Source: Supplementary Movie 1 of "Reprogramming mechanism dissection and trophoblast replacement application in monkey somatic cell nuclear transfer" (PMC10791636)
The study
The authors compare monkey embryos made by sperm injection (ICSI) with embryos cloned by somatic cell nuclear transfer (SCNT), and develop a micromanipulation method, trophoblast replacement, meant to pair the inner cell mass (ICM) of an SCNT blastocyst with the trophoblast of an ICSI blastocyst.

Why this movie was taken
It illustrates that procedure at the bench. The materials are ICMs isolated from SCNT blastocysts by immunosurgery (zona pellucida dissolved, then antibody and complement) and ICSI blastocysts that keep much of their zona pellucida. The tools described are a bevelled pipette about 50 µm in diameter and a laser. The view is a single greyscale panel, apparently transmitted light, with no fluorescent marker mentioned. The first and last frames are very dark, possibly fades. No clock or scale bar is visible in the frames checked, and the frame interval is not stated; the film may be edited. The caption says only "monkey"; rhesus is likely but not confirmed for this clip.

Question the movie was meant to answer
How are the isolated cells and the blastocysts handled under the micromanipulator, and what becomes of each?

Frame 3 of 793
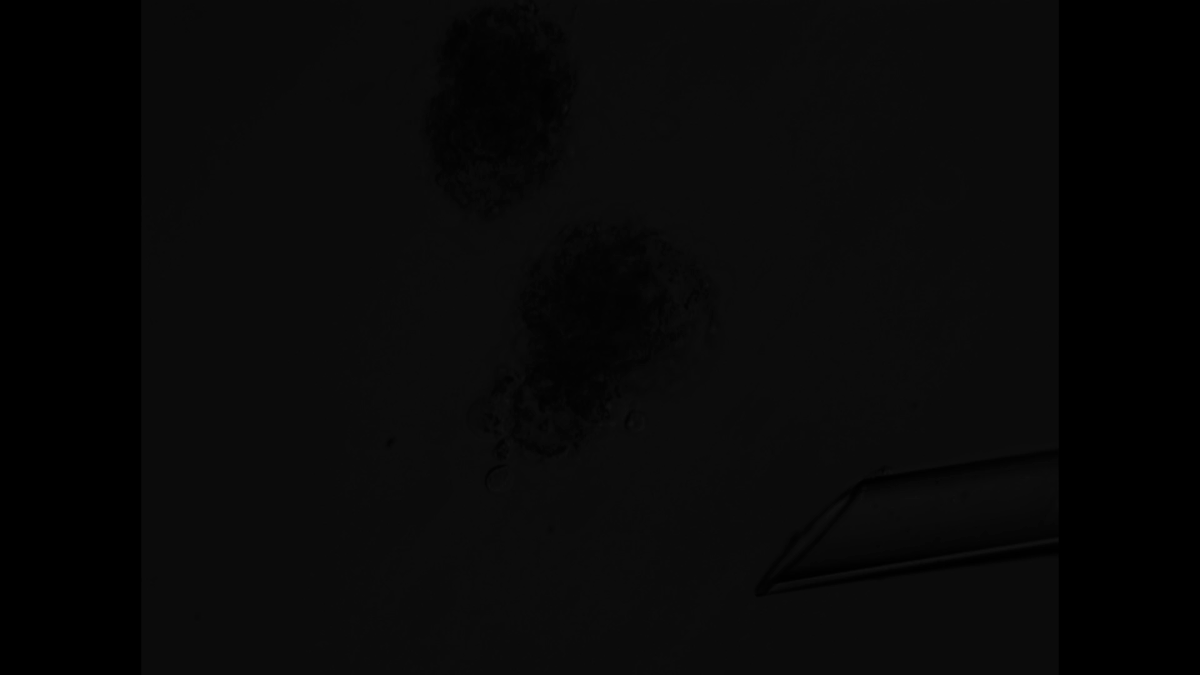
A monkey blastocyst has two working parts. The trophoblast is an outer epithelium that pumps fluid into the cavity and later builds the fetal part of the placenta, while the inner cell mass (ICM) gives rise to the embryo proper. In cloned embryos generally, reprogramming errors often show up as placental defects, so the authors pair a cloned ICM with a trophoblast from a sperm-injected embryo. This movie can show whether the cells survive handling and where they end up, but not whether the placenta is rescued.

The two compact clumps are probably ICMs from SCNT blastocysts after immunosurgery, since neither shows a zona, a cavity or a continuous outer epithelium. Tight junctions in the trophoblast normally keep antibody away from the ICM, so complement kills mainly the outer cells. The rough, grainy lower end of one clump, with rounded cells or blebs hanging from it, fits lysed trophoblast not yet shed, although damaged ICM cells could look the same. The dense cores suggest that cell adhesion still holds, but they don't prove viability.

The bevelled pipette waits nearby with no cells inside. If it is the 50 µm tool, both clumps are wider than its bore and would have to deform or be broken up to enter. No recipient blastocyst is in view yet.

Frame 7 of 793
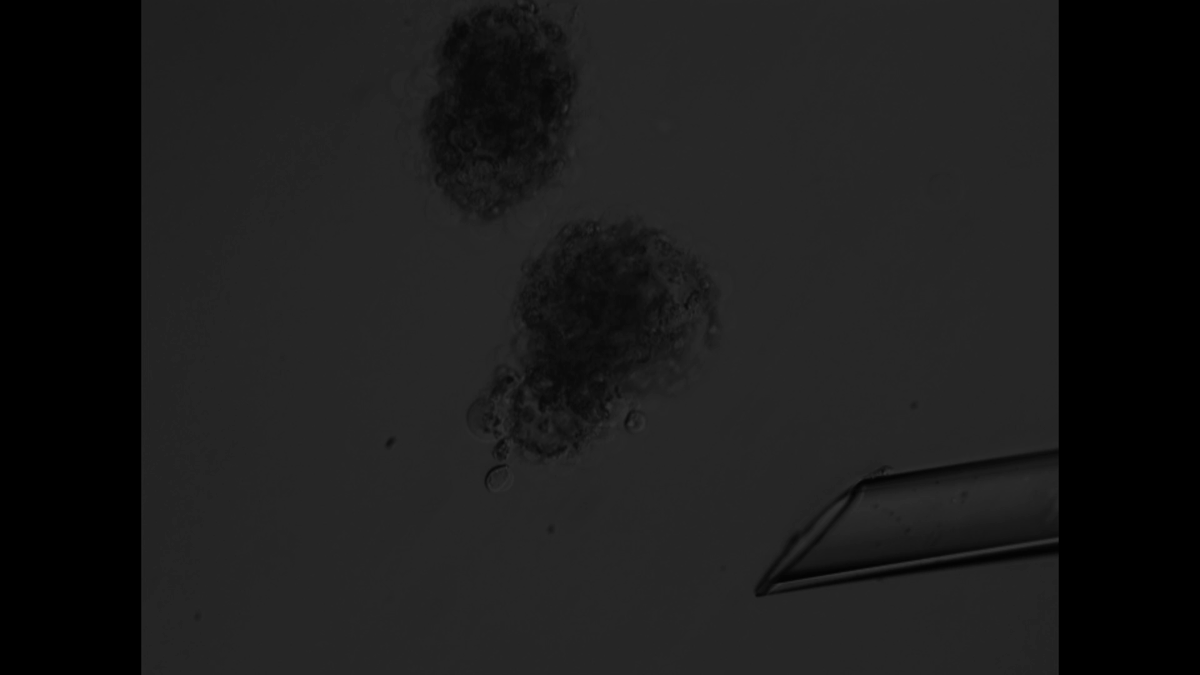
The film holds one still picture while it fades in, so whether either clump is moving or changing cannot be judged yet; what now shows up was already there. The better light reveals faint, nearly transparent round bodies fringing much of both clumps, outside their dense cores. These fit trophoblast cells killed by complement. Complement's membrane attack complex is known to punch pores in the plasma membrane, so water and ions rush in, the cell balloons and its contents leak out, leaving a pale ghost or bleb. The cores stay dark and packed, as expected of cells the antibody didn't reach.

This strengthens the immunosurgery reading and widens the earlier one: the probable lysed layer surrounds both clumps, not just the rough end of one. Blebs from stressed ICM cells, or cells lying out of focus, could look similar. If these are ghosts, they would have to be stripped off to leave a clean ICM. The pipette is still empty and apart from the clumps.

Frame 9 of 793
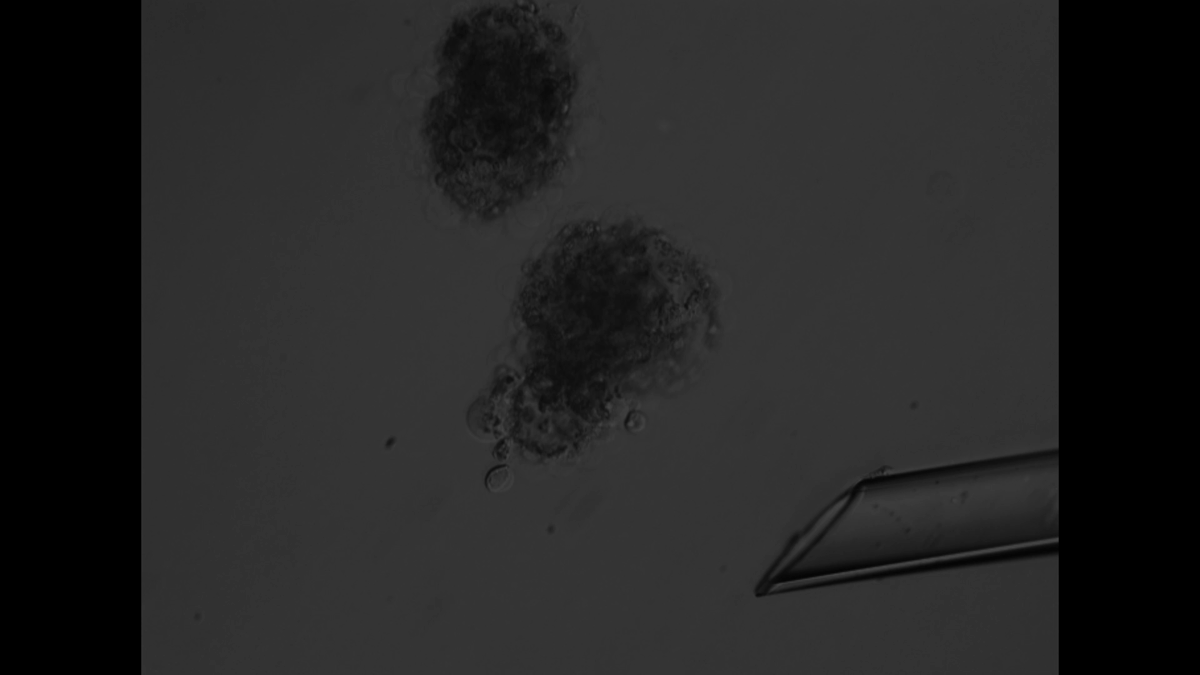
The ICM clumps reveal nothing new about their behaviour here, because the same still picture is held and only the fade brightens. The compact cores, the pale fringe of probable complement-killed trophoblast and the rounded cells or blebs at the rough end of the lower clump are exactly as before, so neither cell health nor the progress of lysis can be read from them.

The hanging cells may be held by remaining adhesions or sticky material from lysed neighbours, or may simply be resting on the dish; only suction or a push would tell these apart. Whether the pipette is already drawing in or expelling medium cannot be told from a held picture. The clumps have not yet been handled in view.

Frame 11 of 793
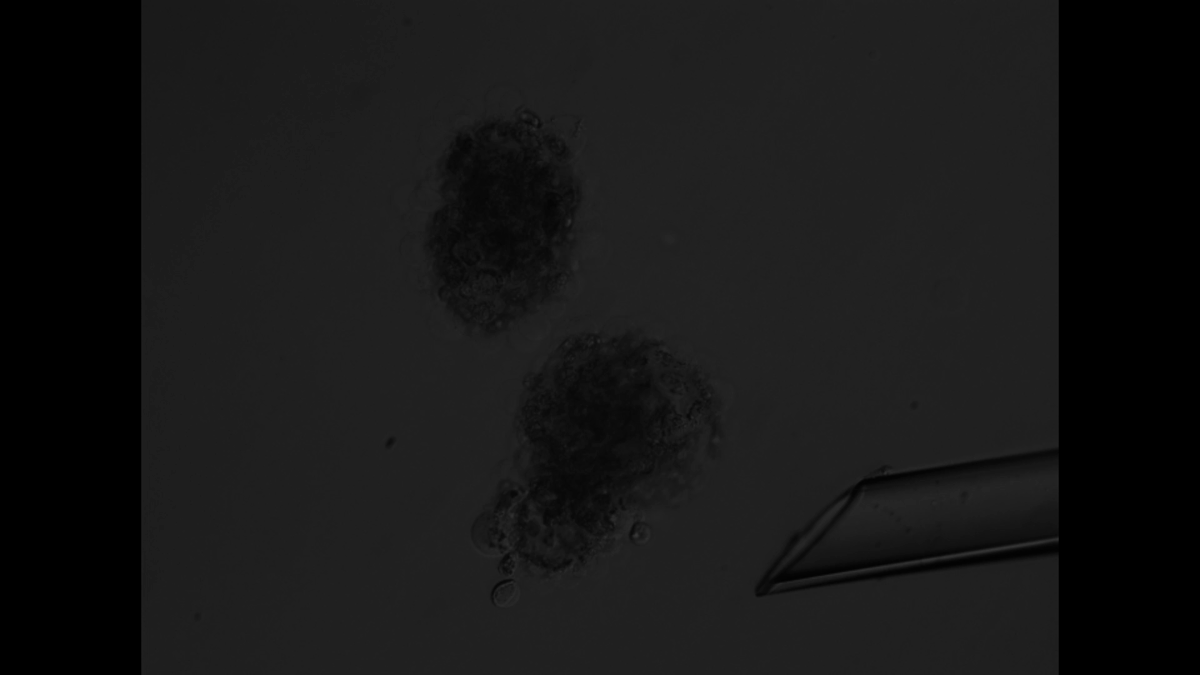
The cells themselves do not visibly react: both ICM clumps, the rounded cells hanging from the lower one and a faint ghost lying free nearby all shift together, keeping their shapes and spacing, while the pipette stays put. That fits the operator moving the dish to bring both clumps into view beside the tip, rather than suction or cell movement. The shift appears in a single step between two stills, and the new still is darker, so a film cut is also possible.

The upper clump is now fully in view, and pale, balloon-like bodies surround its far end too. This supports complement lysis of a nearly continuous outer layer around a denser core. The hanging cells come through the shift without detaching, but cells merely resting on the dish would travel with it too, so their adhesion remains untested.

Several dark specks stay fixed as the clumps move, so they are probably dirt in the optics and say nothing about flow in the medium.

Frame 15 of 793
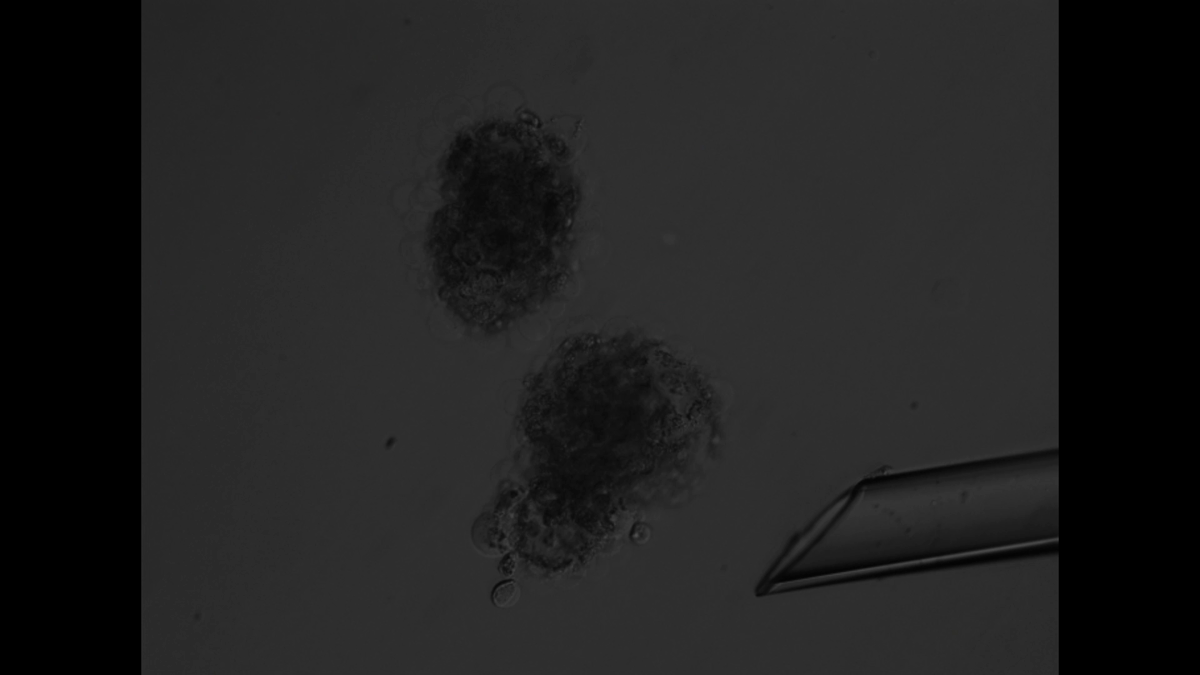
The ICM clumps again give no information about movement, because one still picture is held while the fade slowly brightens. Their lack of drift is therefore no evidence about flow, suction or adhesion.

What the held picture does show is the starting state of the tissue. Pale, probably lysed trophoblast shells surround the upper clump almost completely, the rounded cells or blebs sit at the rough end of the lower one, and nothing touches either. The faint, probable ghost lying free near the pipette, which moved with the clumps earlier, suggests that some dead cells have already come loose, perhaps during the washes that usually follow complement treatment. Since it lies in the medium and not in the optics, it could serve as a flow marker once the picture changes. Adhesion between the dead shells and the cores remains untested.

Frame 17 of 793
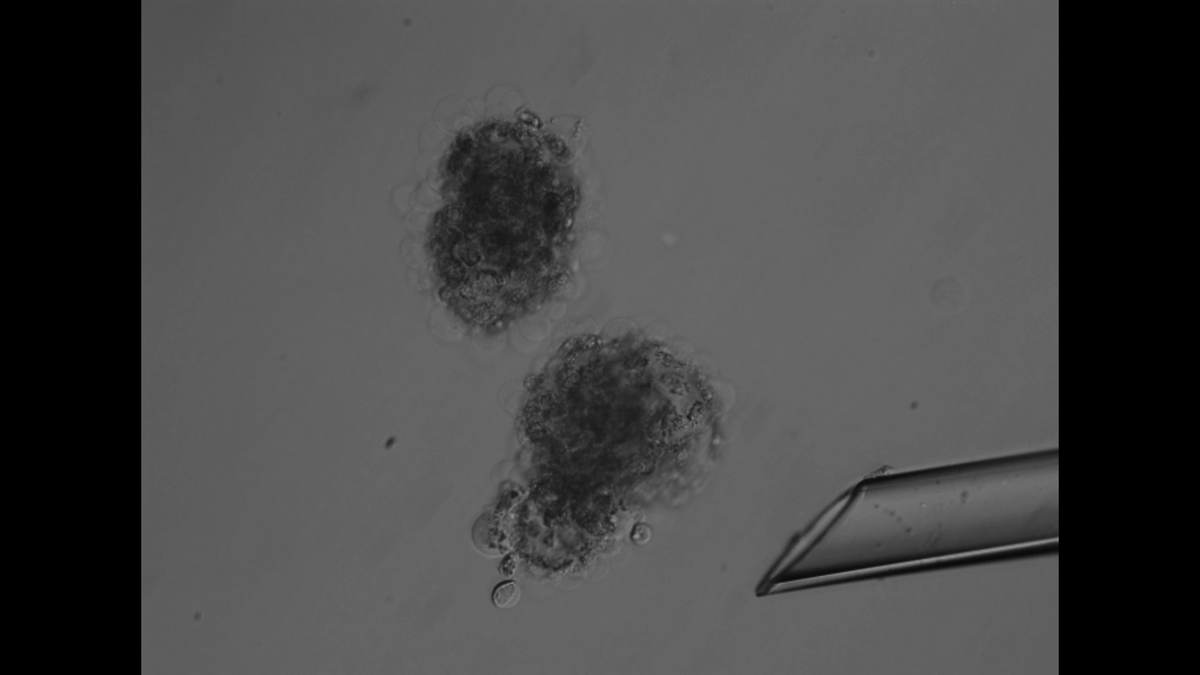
Neither ICM clump changes shape or place, and the free ghost and the hanging cells stay put too. This is a new picture, brighter than the fade alone would make it, so the stillness is real: the earlier shift has ended, and there is no noticeable suction or outflow where the ghost lies, unless it is stuck to the dish. The clumps have still not been handled.

The clearer view refines what immunosurgery probably left behind. The pale layer around both clumps is a scalloped row of separate, swollen, nearly empty spheres, some almost bridging the gap between the clumps. A living trophoblast is a flat, tense sheet held by junctions and an actin cortex, so this outline fits cells that complement has perforated, which have lost that tension and ballooned one by one. Large blebs could look the same.

The lower clump is also less uniform than "dense core" implied: toward the pipette it has a paler, coarsely granular patch. This could be collapsed trophoblast debris lying over the ICM, a thinner region, or damaged ICM cells. Without a viability dye, the frames cannot separate these.

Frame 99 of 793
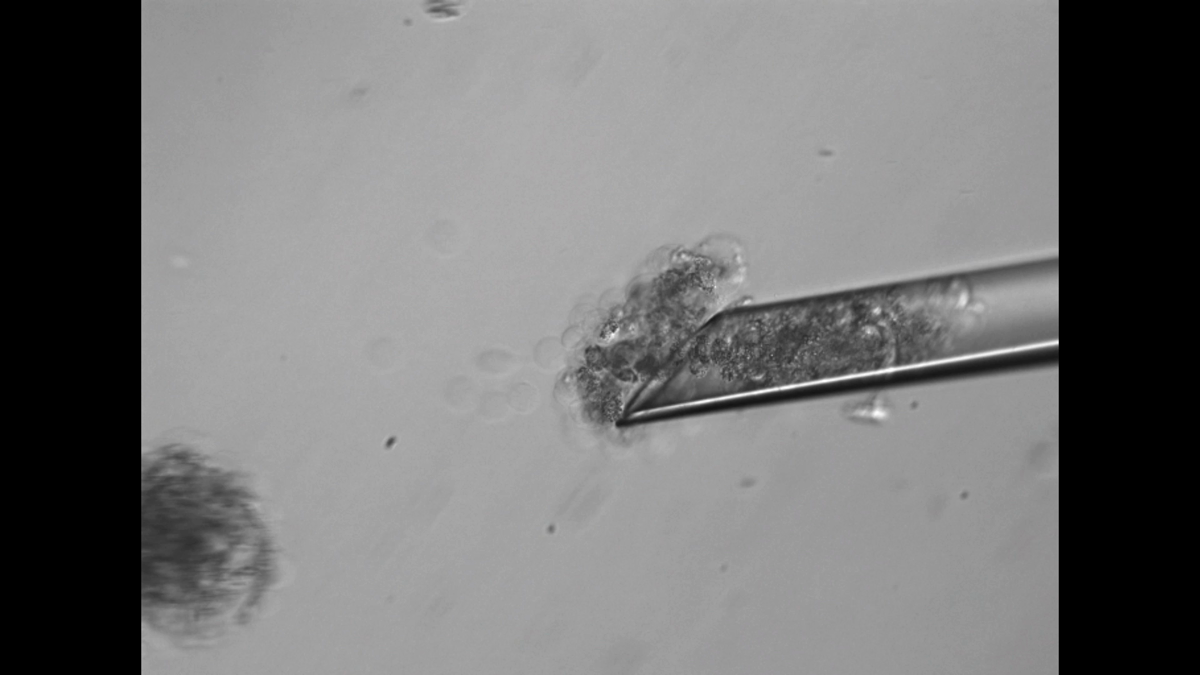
The upper ICM clump is being squeezed through the pipette, probably to strip off its lysed trophoblast. The tip pressed against its side, then suction drew much of it in as a cylinder narrower than the original clump, so the tissue is soft enough to deform. A coarse, granular remnant fringed with pale ghosts stayed jammed at the bevel, with only loose clusters between it and the denser plug. The plug has since moved back to the mouth, and several ghosts now float free ahead of it, which suggests gentle expulsion has begun.

Shear at the rim would break the weakest attachments first. Perforated cells lose the cytoskeletal support for their junctions, whereas living ICM cells should hold together. The remnant may be the dead shell, but it contains dense cells as well as ghosts, so torn ICM is possible. That weakens my simple split into pale dead layer and dark healthy core.

The other clump was not aspirated; its late smearing fits movement of the dish.

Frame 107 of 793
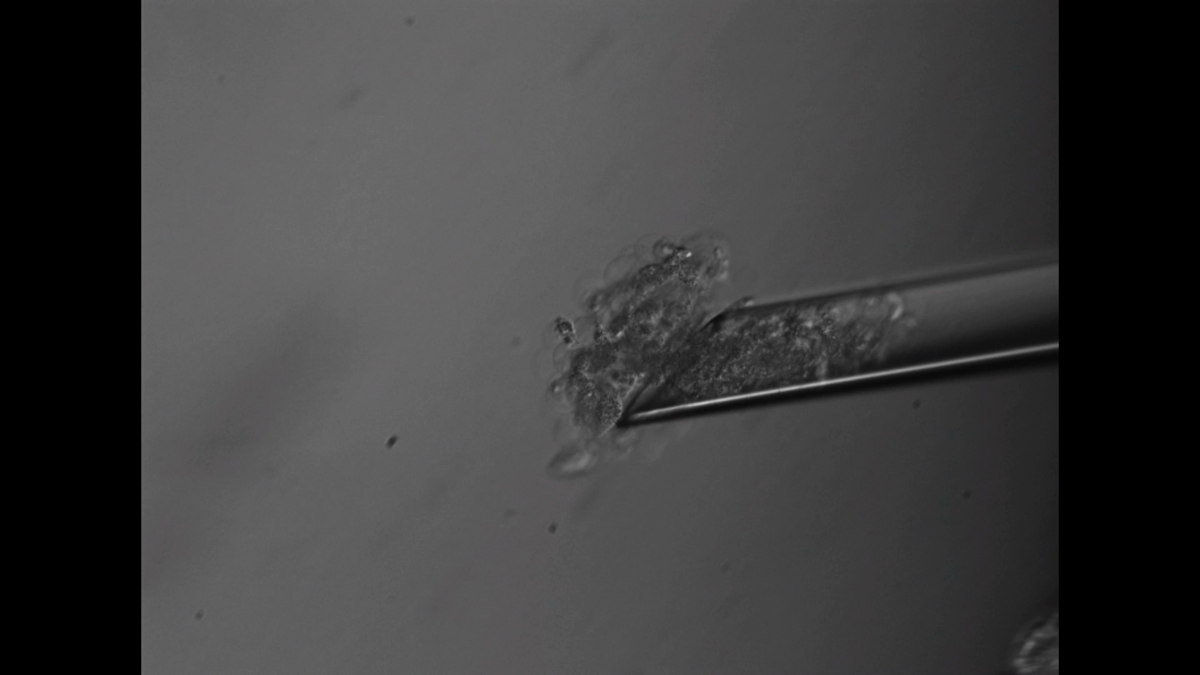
The ICM tissue is being carried away from where it was first aspirated, without having been cleaned of its outer cells. The other clump and the free ghosts ahead of the tip are gone, while the granular mass stays at the bevel with pale ghosts still fringing it. This fits moving the dish beneath a fixed pipette, although a film cut is possible, and the dimmer, uneven light says nothing about cell health.

The plug has also advanced: its rear end lies closer to the mouth, and dense tissue now meets the mass outside with no clear gap. Mild outward pressure would do this, and so would elastic recoil of squeezed tissue. The outer mass probably clings through surviving adhesions or sticky contents of lysed cells, though being wedged at the rim would look the same.

I should soften the stripping idea: the pipette may simply be loading and transporting the clump. A new scalloped body at the edge of the field is too cropped to call a recipient blastocyst.

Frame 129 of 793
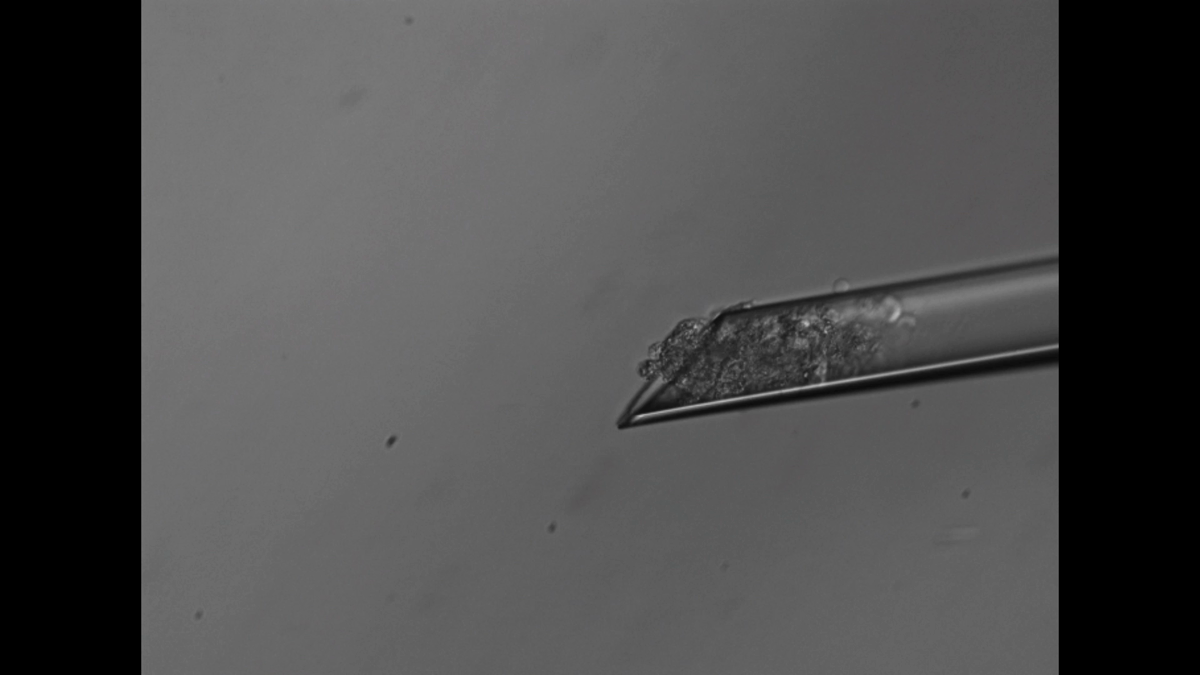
The pipette has parted from the outer mass and kept only the tissue inside it, so the clump has been divided. In the next still a curved dark boundary appears that fits the edge of a medium drop under oil. Granular material like the remnant lies inside it, while the pipette sits beyond with a bright, curved interface across its mouth. Surface tension as the tip crossed into oil could have sheared off whatever still clung outside, but the separation itself falls between stills.

The tip is then back in clear surroundings, probably a fresh drop. The interface is gone and small rounded cells or blebs bulge from the mouth, yet the rear of the plug has barely moved. This looks more like relaxation of compressed, adhesive tissue than full expulsion. The kept piece is probably ICM, though the discarded part may include some too.

The outer mass still clung when the tissue set off, but much of it has not made the crossing, so the transfer itself has done part of the cleaning.

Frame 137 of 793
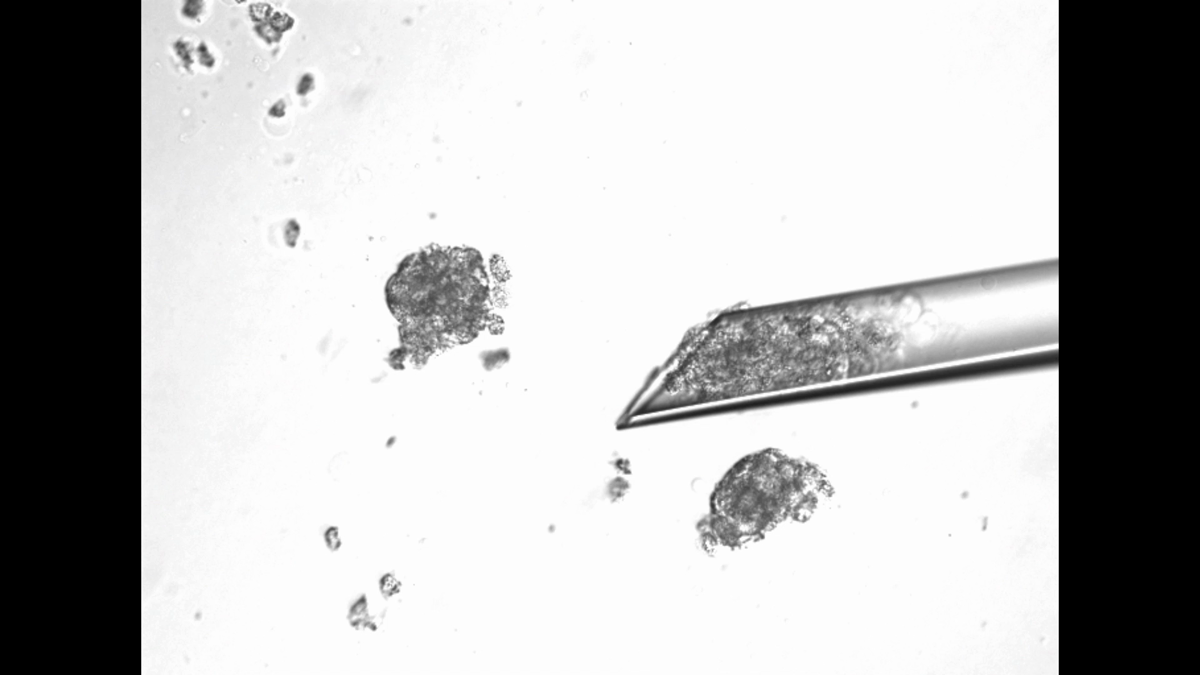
The operator appears to have brought the pipette to a working site where two compact cell clumps already lie, and the retained tissue has been drawn slightly back. The scene changes in one step between stills, so the journey is not shown. The cells that bulged from the mouth now sit nearly flush with the bevel, and the plug's rear edge lies a little deeper. Mild suction would do this, and the tissue follows as one piece, so adhesion still links its cells.

The two clumps have no zona, cavity or broad ghost fringe, and they are only slightly wider than the bore, much smaller than the clumps at the start. They are probably ICMs already stripped by passage through the pipette, and the small dense clusters scattered around them could be discarded trophoblast. Collapsed embryo fragments are an alternative, and the ragged edges could mean incomplete cleaning or torn ICM.

Pale spheres still trail the plug inside the pipette, so the kept piece is less clean than I implied when I called it probable ICM.

